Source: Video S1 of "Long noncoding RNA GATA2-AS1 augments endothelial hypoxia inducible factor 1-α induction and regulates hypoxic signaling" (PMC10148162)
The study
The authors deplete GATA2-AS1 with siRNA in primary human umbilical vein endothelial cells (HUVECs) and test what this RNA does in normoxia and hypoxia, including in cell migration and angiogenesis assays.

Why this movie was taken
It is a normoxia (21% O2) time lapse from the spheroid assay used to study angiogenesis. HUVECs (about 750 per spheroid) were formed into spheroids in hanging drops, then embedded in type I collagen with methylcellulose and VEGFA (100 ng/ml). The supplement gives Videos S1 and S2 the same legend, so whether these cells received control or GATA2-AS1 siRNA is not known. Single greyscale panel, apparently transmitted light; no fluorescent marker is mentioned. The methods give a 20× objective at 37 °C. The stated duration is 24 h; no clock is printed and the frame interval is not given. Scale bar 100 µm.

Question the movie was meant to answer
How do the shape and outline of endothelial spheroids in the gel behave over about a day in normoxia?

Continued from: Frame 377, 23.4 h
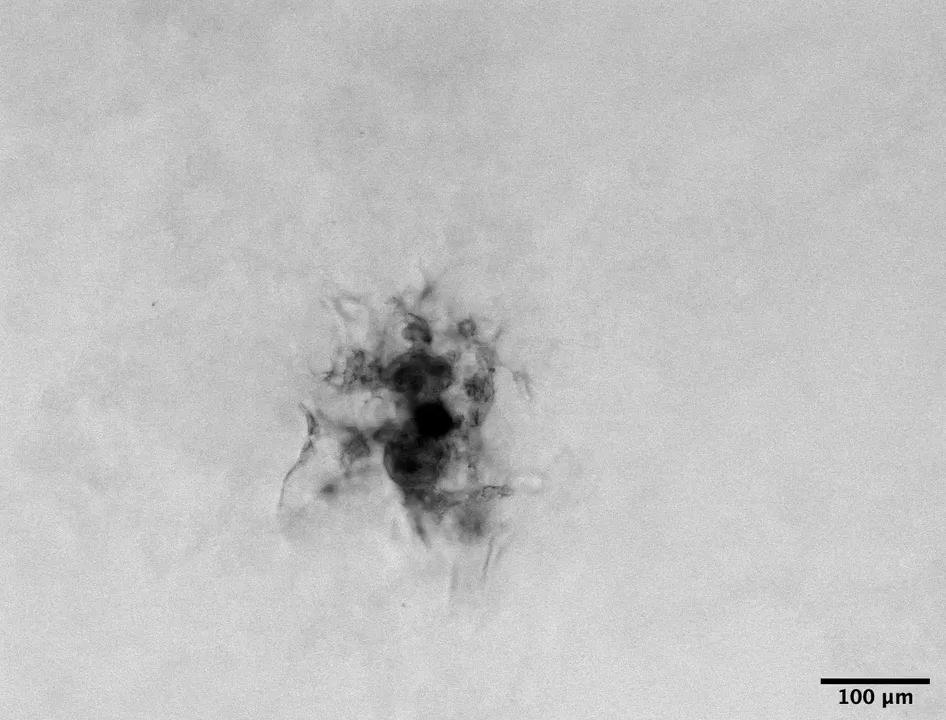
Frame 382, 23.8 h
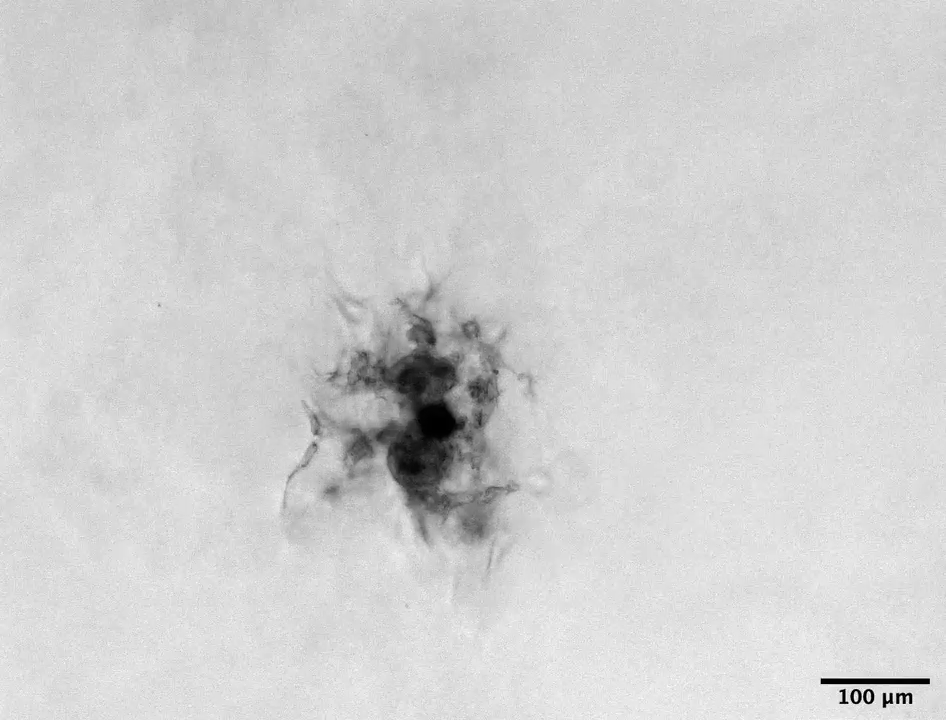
The endothelial cells largely hold their arrangement at the end of the day: cohesive, rounded cores remain surrounded by short, branched processes. The whole cluster moves about 5 µm sideways, but gel specks move with it, so this is drift rather than migration or new traction.

The pale gap between the angular cell and the tapering thread on the tufted flank persists, and each piece keeps its own outline. This fits two elongated cells meeting end to end, one leading and one nearer the flank, though one cell with a very thin neck is not excluded. Fine lines above the upper core look longer and crisper, but refocusing may explain that.

Over the day, then, these cells kept compact cores, probably pulled collagen inward and invaded locally, without forming long, multicellular radial sprouts or a visible lumen. Without the siRNA identity, this cannot be assigned to GATA2-AS1.

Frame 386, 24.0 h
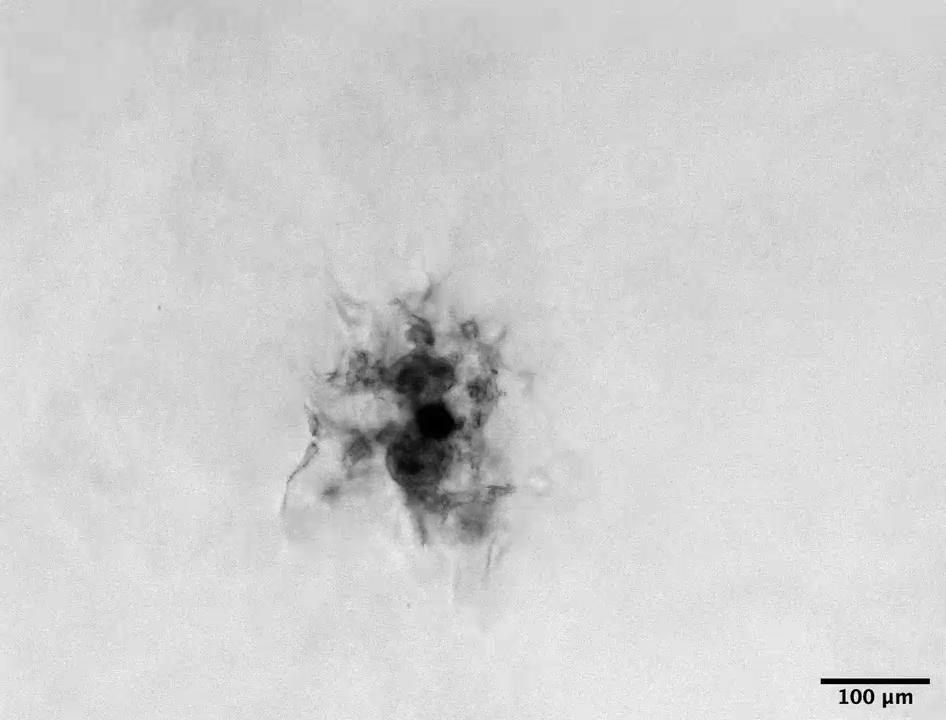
The endothelial cells show no clear new movement in these last minutes: cohesive, rounded cores and short, branched surrounding processes hold their form and spacing. The pale gap in the line of cells on the tufted flank also keeps its place, which still fits two elongated cells meeting end to end, or one with a very thin neck. A membrane or junction marker would be needed to decide.

The small forked process beyond the side strand loses its stalk and fine lines above the upper core fade, but this final picture is only partly renewed by video compression, so the loss of faint detail is not evidence that the cells retracted. The day therefore ends with local, irregular invasion around compact cores, and no visible lumen.

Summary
In this assay, VEGFA-stimulated endothelial cells balance two tendencies: junctions and actomyosin hold them in a compact mass, while integrin adhesion, actin growth and proteolysis let surface cells enter collagen. At 0.0 h, two smooth aggregates show no clear sprouts, with a fainter patch, perhaps loose cells, beside them at another depth. They become rounder by about 1.3 h while the gel already creeps inward, then the upper one sends out its first processes between 1.7 and 2.6 h.

By 4.8 h the core centres have come from about 165 to about 100 µm apart, while gel specks move inward, probably because cells pull on the collagen. From 5.9 to 10.1 h, cells protrude on several sides, and the patch draws in and comes into focus as a strand beside the cores. Invasion and contraction then slow until about 13.3 h, with the centres about 75–80 µm apart. Inward pull picks up again between 13.3 and 16.3 h as thin processes grow from about 14.8 h. The longest, on the lower aggregate's tufted flank, lengthens late, near 21.6–22.6 h. The last hour shows mostly refocusing and slight drift.

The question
The movie answers the descriptive question partly. Over a day in normoxia, the endothelial aggregates change from smooth, separate bodies (0.0 h) to close, compact cores with spiky protrusions (4.8 h), then to an irregular, branched outline (13.3 h) with longer, thin extensions (22.6 and 24.0 h). Rounded cores remain, so many cells stay cohesive while others invade locally. No long, multicellular radial sprouts or lumens are evident.

Focus changes make sprout number, length and fusion uncertain, and part of the final outline comes from the strand that was already beside the aggregates rather than from new sprouts. The companion normoxia movie (Video S2), with the same legend, follows a single spheroid that also puts out mostly short, irregular processes, draws gel inward and shows no clear lumen. These features are therefore shared by both movies, but because neither siRNA is known, the pair cannot show what GATA2-AS1 does.

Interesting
First, the gel moves inward from several sides by about 7 µm before any sprout is seen, at roughly 5–8 µm per hour for the first ten hours and about 2–4 afterwards, and the aggregates approach mostly between 1.5 and 5 h, when protrusions are still short. Cells may tension the collagen before they invade far, bringing neighbours together. Glioblastoma spheroids contract collagen before migrating (PMC11069407), and endothelial sprouts pull matrix toward their base (PMC6946139). I am moderately confident, since the early motion is strongest near the cluster and the companion spheroid does the same, but whole-gel shrinkage may add a share. Beads in the gel, cell-free gels and blebbistatin would test it.

Second, early processes round up, bead or bleb, yet branched ones later persist nearby. Cells might switch from bleb-like to actin-rich, adhesive protrusion, or some may die while others invade. Confidence is low. Live F-actin imaging with a death dye, in three dimensions, would separate these.

Third, the small body between the cores becomes very dark and compact, with no processes that can clearly be traced to it. It could be a dense or dead cell clump, or debris carried by the contracting gel. Confidence is low because it overlaps the cores. Nuclear and viability stains with confocal sectioning would identify it.

